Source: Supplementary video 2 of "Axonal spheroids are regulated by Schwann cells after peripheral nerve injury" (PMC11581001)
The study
The authors cut the posterior lateral line nerve of living, anaesthetised 3-day-old zebrafish larvae with a laser and film the degenerating axons on the far side of the cut. They follow axonal spheroids, which are calcium-rich focal swellings along injured axons, and ask whether the surroundings of the axon, including Schwann cells, affect them.

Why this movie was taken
It is part of the basic description of individual spheroids over time in injured larvae. Neurons express the calcium sensor HuC:GCaMP6s (brighter when calcium rises), shown here in inverted grey, so darker means more signal. Single panel, described as a maximum projection of a confocal stack with 1 µm slices; anterior/posterior runs along the left/right axis. Magenta arrowheads mark spheroid material of interest. The printed clock, read as h:mm:ss and probably counted from injury, runs from 1:58:00 to 4:58:00 over 37 frames, about 5 min apart. Scale bar 10 µm.

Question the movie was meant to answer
What happens to the shape, size and signal of an individual spheroid over time after the nerve is cut?

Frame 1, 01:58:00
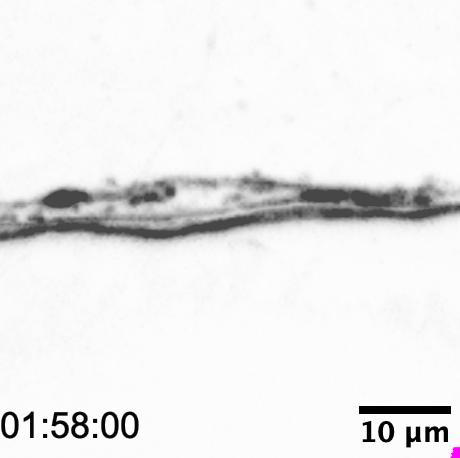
The posterior lateral line nerve is a bundle of mainly sensory axons that carries water-motion signals from neuromasts along the trunk to the brain, with Schwann cells accompanying it (unlabelled here). Each axon depends on its cell body for supplies such as the NAD-synthesising enzyme NMNAT2, and on ATP-driven pumps to keep calcium low. Laser cutting has removed that supply from this distal stretch. In cultured injured axons, SARM1 activity is followed by ATP loss, then calcium influx, then loss of membrane integrity (PMC8612704); in zebrafish lateral line axons the late calcium rise needs Sarm1 (PMC6992705). The movie asks how individual calcium-rich swellings behave during this process.

About two hours after the probable time of injury, the axons differ in condition. Several already carry spheroids: smooth, spindle-shaped swellings roughly 5 µm long with strong GCaMP6s signal, joined to much fainter, thinner axon segments. Smaller beads and patchy material suggest that other axons are already breaking up. Along the nerve's other edge, a strongly labelled process remains continuous. The study's overlapping recording of this same nerve (its video 3) shows that process barely detectable until 1:43, intermediate at 1:48 and saturated by 1:53. A severed axon cannot be supplied with that much new sensor in ten minutes, so its calcium has just risen sharply while its shape is still intact. The darkest structures are saturated, so any further rise inside them is hidden.

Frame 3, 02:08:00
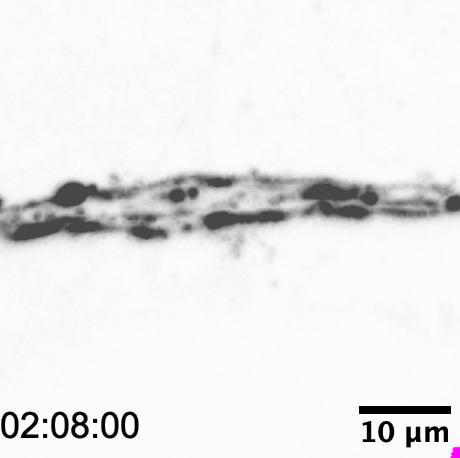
The previously continuous process along the nerve's edge now beads and breaks up, ten to twenty minutes after its calcium rose. By 2:03 it has swellings still joined by narrower, weaker stretches. By 2:08 these are elongated pieces separated by gaps where little or no GCaMP6s signal remains, though very thin membrane tethers could persist undetected. In cultured axons too, a late calcium influx precedes any change in shape, and swelling and fragmentation follow soon after (PMC8612704). Swelling before separation suggests that cytoplasm moves from the necks into the beads. Probably calpains have cut the supporting cytoskeleton, letting membrane tension pinch the cylinder into pearls.

Spheroids on the other axons change shape too. The spindle-shaped one becomes shorter, wider and rounder, with a small bud beside it, while the irregular cluster nearby resolves into two round bodies. Rounding fits membrane relaxing once internal support is lost, but the spindle's outline also grows by about a third, so cytoplasm or water is probably entering as well. The axons evidently share a programme but enter it at different times.

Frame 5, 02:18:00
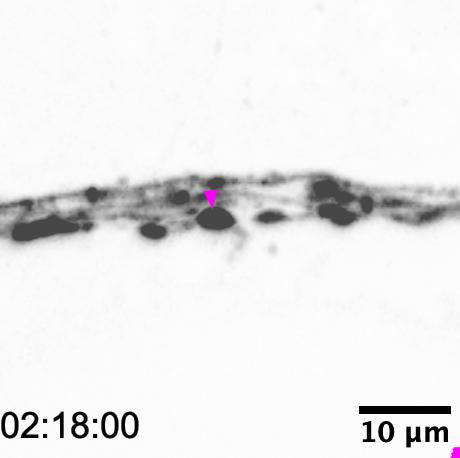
The fragments of the nerve-edge axon are now splitting and rounding into individual spheroids. The marked one begins as the thick end of a piece about 9 µm long. By 2:13 it has bulged, while a thin neck joins it to a smaller swelling; by 2:18 the GCaMP6s signal in that neck is lost, leaving a lens-shaped spheroid about 4 µm long and a separate smaller body. This supports the idea that cytoplasm drains from necks into beads, probably driven by membrane tension once the cytoskeleton fails. Osmotic water entry, as ion pumps run down, could add to the swelling. A neighbouring fragment likewise absorbs or loses its tail and becomes oval.

Growth is not the only outcome. The large spheroid on the opposite edge keeps its size and saturated signal to 2:13 and is gone by 2:18, leaving only a small round body where its bud had been. The study uses this same spheroid as its example of uniform disappearance, loss without a visible change of shape. Membrane rupture with sensor leakage fits best: in cultured axons, swellings that keep cytosolic GFP still exclude dextran, while fragments that admit dextran have lost their GFP (PMC8612704). A calcium fall remains possible.

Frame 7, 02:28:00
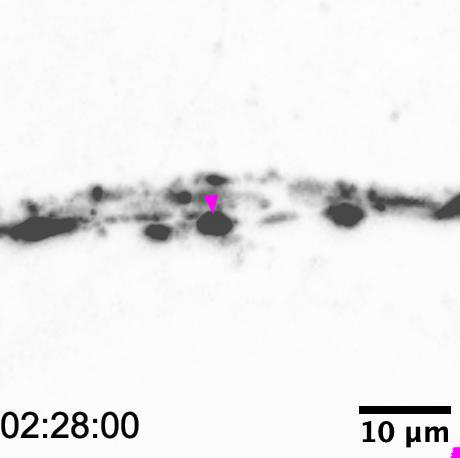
The remaining thin axons now break up while the marked spheroid rounds and persists, so neighbouring pieces of the nerve are following different courses. At 2:18 fine strands still run along the edge opposite the marked spheroid; by 2:23 most are patchy, and by 2:28 they are mainly granules and short pieces. The marked spheroid stays strongly labelled and changes from a lens to a blunter oval at about the same length, as expected if membrane tension acts on a sealed compartment with little cytoskeletal support.

The smaller body that separated from it fades by 2:23, becoming a thin, weak streak. In the cluster farther along, an upper swelling dissolves into diffuse signal as the lower one becomes a single compact oval. Fading without rounding suggests falling calcium or sensor leaking through a failing membrane; the diffuse patch makes disintegration plausible. Retained signal suggests the marked spheroid's membrane still holds its contents, though saturation hides whether its calcium is changing.

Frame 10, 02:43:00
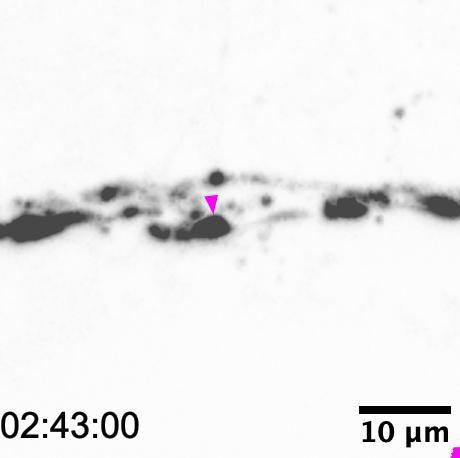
The marked spheroid holds a rounded form for about ten minutes and then deforms abruptly, so rounding is not its end state. It remains about 4 µm long through 2:38, but by 2:43 it is a teardrop roughly 6 µm long, drawn out toward the neighbouring spheroid. That neighbour rounds by 2:33, stretches toward the marked one by 2:38 and becomes lobed by 2:43, while GCaMP6s signal strengthens between them. A residual membrane tether could be refilling, or spheroids and intervening debris could be fusing or simply overlapping in projection. Unlabelled Schwann cells or phagocytes could also be squeezing them.

The spheroid in the farther cluster also changes from a smooth oval to a longer, uneven body at 2:43, which suggests a force or instability beyond membrane tension. Meanwhile the diffuse patch beside it disappears by 2:33 and fine granules thin out, through sensor dispersal or debris uptake. The weak streak persists, making lower calcium or partial sensor loss more likely there than complete disintegration.

A small spot becomes distinct about 8 µm off the nerve by 2:33 and stays in place, beside a very faint fine line. It could be debris inside a phagocyte, or part of an unrelated neurite, since the sensor is expressed in neurons generally.

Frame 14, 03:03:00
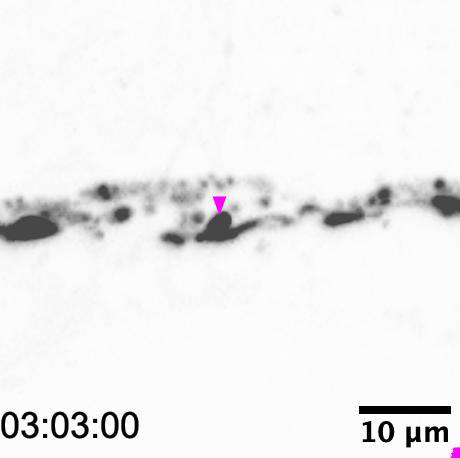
The marked spheroid stays strongly labelled but is being remodelled, so its membrane probably still encloses its contents about 45 minutes after separation. It lengthens into a spindle about 6 µm long by 2:58, when a small bump rises, and by 3:03 has a tall bud plus a tapered arm running along the weak streak. That streak meets the spheroid from 2:48, and by 2:58–3:03 a wavy strand runs with only faint breaks from the arm nearly to the farther spheroid. This suggests that a thin remnant of the axon survived between them or has rejoined; cytoplasm may be entering it, although overlap is possible. The bud could be a pressure-driven bleb or membrane pulled by an unlabelled Schwann cell or phagocyte.

The neighbouring spheroid touches the marked one at 2:48 with no resolvable gap, then separates and shrinks, arguing against lasting fusion though not against brief exchange. The farther spheroid also becomes much slimmer, losing nearly half of its projected area between 2:53 and 3:03, probably through loss of contents into the strand or through a leaking membrane. On the opposite edge, a round body vanishes by 2:48, leaving faint granules, consistent with rupture or fragmentation. The off-nerve spot fades and is lost by 2:58.

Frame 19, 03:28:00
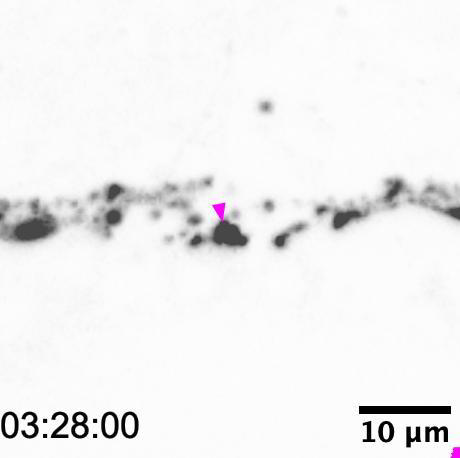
The marked spheroid draws in its bud and arm and then loses size, so the extensions were reversible but its mass is not simply being reshuffled. The bud shortens by 3:08 as the arm thickens near the body, and by 3:13 both have given way to a two-lobed body about 4 µm long. Cytoplasm from the arm may have flowed back at first, because the outline is largest at 3:08, near 10 µm². By 3:28 it covers only about 6 µm², and the decrease begins as the arm breaks away. The spheroid has probably lost cytoplasm with the arm, or through water loss or leakage; becoming more compact in depth could explain part of it. The GCaMP6s link to the streak is lost by 3:18, and by 3:23 the streak's near end has rounded into a bulb, leaving a gap of about 3 µm by 3:28. That pinching and recoil favours a real membrane tether over chance overlap.

The very large spheroid on the side away from the streak also shrinks, from about 10 to 6 µm² between 3:13 and 3:28, while still saturated. Granules on the opposite edge disappear by 3:18. The farther debris now follows a smooth arch, perhaps around an unlabelled cell. A round spot appears about 10 µm off the nerve at 3:28, some 15 µm along from where the earlier off-nerve spot was lost, so it is probably a different object.

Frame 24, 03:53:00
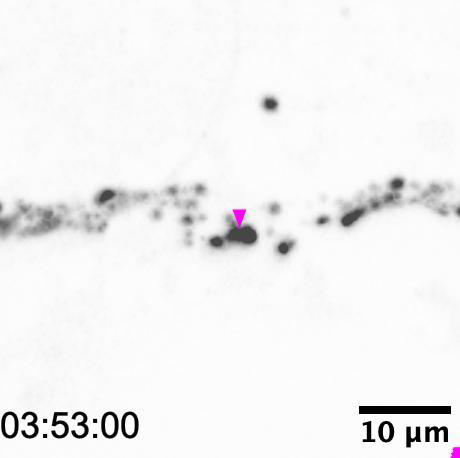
Two more spheroids break down at different speeds while the marked one survives, so disintegration is set locally rather than along the whole nerve at once. The large spheroid on the side away from the former streak keeps shrinking: it stretches slightly by 3:33, fades unevenly from 3:38, and is patchy signal and then fine granules by 3:53. Nearer the marked one, a round body is intact at 3:33 but only granules remain by 3:38. The slow course suggests progressive loss and fragmentation, the fast one membrane rupture. Phagocytes could contribute to either, and falling calcium alone would not explain the granules.

The marked spheroid keeps strong GCaMP6s signal in its core, so it probably remains sealed, but it too is smaller: by 3:53 its outline is about half of that at 3:08. It could be shedding small lobes, losing water or leaking slowly; a general dimming of the image is unlikely, because the off-nerve spot brightens over the same frames. It alternates between lobed and compact forms and shifts 1–2 µm along the nerve, as the smaller body beside it draws up to touch it without clearly merging. The former streak loses its tail and rounds into a bulb by 3:43, as expected once a tether is cut.

The off-nerve spot grows from just over 1 to nearly 2 µm across. It barely moves, giving no sign of active transport.

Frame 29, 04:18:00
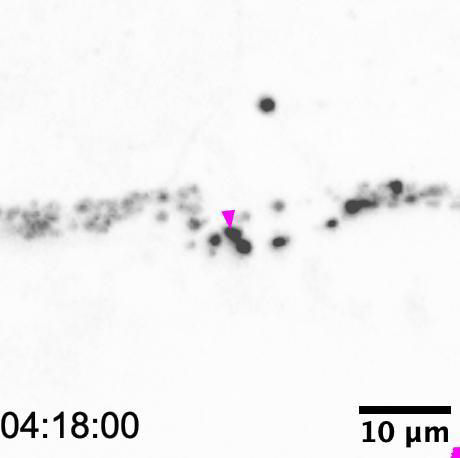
The marked spheroid is constricting across its middle, so one sealed compartment now appears to be dividing. Its two lobes, lying along the nerve at 3:53, tilt obliquely by 3:58, and the waist between them deepens until an oval lobe and a round one share a narrow neck at 4:18. The whole body is now only 3–3.5 µm long. Both lobes keep strong GCaMP6s signal while their combined outline falls only modestly, so most of the contents are probably being partitioned, with some continued loss. Membrane tension or squeezing by an unlabelled cell could drive this, and earlier lobes were reabsorbed, so separation isn't certain. The smaller body beside it pulls clear by 3:58 but lies almost against it again from 4:13, without the two outlines merging.

The bulb left by the streak becomes two lobes by 4:03, two weak spots by 4:13, then one oval at 4:18. A persisting tether could draw the parts together, though rotation in projection is possible.

On the stretch where the large spheroid dissolved, another spheroid weakens from 3:58 and leaves only granules by 4:08. The off-nerve spot becomes a compact sphere about 2 µm across, consistent with a sealed remnant.

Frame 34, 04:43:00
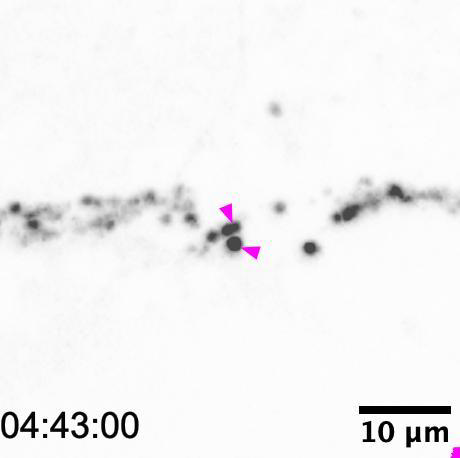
The marked spheroid completes its division, so one sealed compartment has yielded two that both keep strong GCaMP6s signal. The neck is almost gone by 4:23, and by 4:28 a clear gap of about 1 µm separates an oval daughter from a round one, each roughly 1.5–2 µm across. Neither fades, so the membrane probably resealed as the neck pinched off. In the same five minutes the round daughter, the neighbouring bulb and a fragment beyond it all shift 1–2.5 µm the same way along the nerve, while a granule close by hardly moves. A pull from an unlabelled cell, or from residual strands, may therefore have finished the separation. The daughters stay apart at 4:33 and touch again by 4:38 but keep distinct outlines, which argues against fusion, though a fine tether could have drawn them back. By 4:43 the upper daughter is elongated with a slight waist, so it is still being deformed.

The neighbouring bulb forms a dumbbell at 4:28, then returns to one body and becomes round by 4:43, about 3 µm farther away. Its division therefore seems to have reversed.

The off-nerve sphere shrinks slightly by 4:38 and is faint by 4:43, without visible fragments. Rupture, falling calcium, or sensor quenching in an acidifying phagosome could explain this, as could drift out of the imaged volume.

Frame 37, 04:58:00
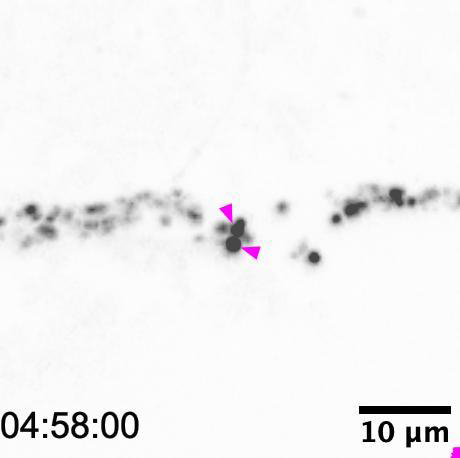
Both daughters of the marked spheroid survive as separate, strongly labelled bodies, so their membranes probably remain sealed about half an hour after division. The lower one stays round, while the upper becomes two-lobed by 4:48 and turns oblique by 4:53, with a narrow lobe by 4:58. They touch throughout without rounding into one body, and their combined outline no longer falls, so the earlier loss of size has paused. A faint patch beside their junction from 4:53 could be shed vesicles or nearby debris, and saturation still hides calcium changes.

The bulb that came from the streak shrinks as weak material appears beside it at 4:48 and becomes separate faint pieces by 4:53. It probably sheds small vesicles while its main compartment stays closed. The small body next to the daughters turns weak and diffuse at 4:58, perhaps starting to disintegrate. The off-nerve sphere is gone by 4:48, with its cause still unresolved.

Over three hours, then, a spheroid is a changeable compartment: it rounds, extends, retracts, shrinks by about half and divides while neighbours fragment or vanish. Local membrane integrity and outside forces probably decide which course each takes.

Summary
A cut axon loses its supplies from the cell body. In cultured injured axons, SARM1 activity leads to ATP loss, calcium influx and then membrane failure (PMC8612704). Here some axons already carried spheroids at 1:58, while one strongly labelled process stayed continuous. The study's overlapping recording of this nerve shows that process turning from barely detectable to saturated between 1:43 and 1:53, so a calcium rise preceded its beading at 2:03 and breakup by 2:08. The marked spheroid separated by 2:18 and rounded by 2:28, probably through membrane tension. It then stretched, put out a bud and an arm by 3:03, drew them in by 3:13, lost about half its outline by 3:53, constricted from 3:58 and divided by 4:28. Both products remained strongly labelled at 4:58, so their membranes probably stayed sealed. Neighbours fared differently: one spheroid vanished between 2:13 and 2:18, another shrank and then dissolved into granules by 3:53, and a third went between 3:58 and 4:08. Local membrane integrity, and perhaps unlabelled Schwann cells or phagocytes, could explain these different fates. In another larva the study reports spheroids moving off axons into Schwann cell cytoplasm.

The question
The movie answers this clearly for shape, fairly well for projected size and poorly for calcium in single spheroids. The marked spheroid goes from an elongated fragment (2:08) to a lens (2:18), an oval (2:28), a budded body with an arm (3:03), a two-lobed body (4:18) and two bodies (4:28–4:58). Its length is about 4 µm at first, reaches about 6 µm around 2:43–3:08 and is 3–3.5 µm by 3:53–4:18. Its outline covers 7–8 µm² through 2:33, near 10 µm² at 3:08 and 3–4 µm² from 3:53 onward, shared between two bodies after division. Depth is hidden, so volume is not measured. GCaMP6s signal stays strong throughout, yet saturation conceals calcium changes. The study presents this spheroid as an example of breakdown into smaller bodies, and the one lost at 2:18 as uniform disappearance, so two fates occur within one nerve. It reports that spheroids disappear more uniformly and sooner without Schwann cells, which this movie does not test. This is one nerve in one larva.

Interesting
1. The arm and bud retract (3:03–3:13), the outline then falls, and the streak that joined the arm recoils into a bulb by 3:43. Spheroids may stay linked by membrane tethers and exchange or lose cytoplasm through them. I am moderately sure of the tether, less so of exchange. Photoconverting a cytosolic protein in one spheroid, with a membrane marker, would test both.

2. One spheroid vanishes within a single five-minute interval (2:13–2:18), while the largest shrinks from at least 3:13 and fades to granules only by 3:53. This could reflect rupture versus progressive loss. The difference in timing is clear, the mechanism uncertain. Faster imaging with a calcium-insensitive cytosolic protein, a membrane marker and labelled phagocytes would separate calcium fall, leakage and engulfment.

3. Two separate spots appear off the nerve: a small one about 8 µm away (2:33–2:53) and a sphere about 10 µm away that appears at 3:28, grows to 2 µm, barely moves and is gone by 4:48. They could be debris inside phagocytes, but I have low confidence: their origin was not seen, and they could be parts of unrelated neurites. Labelled macrophages and a pH-sensitive axonal marker would test this.

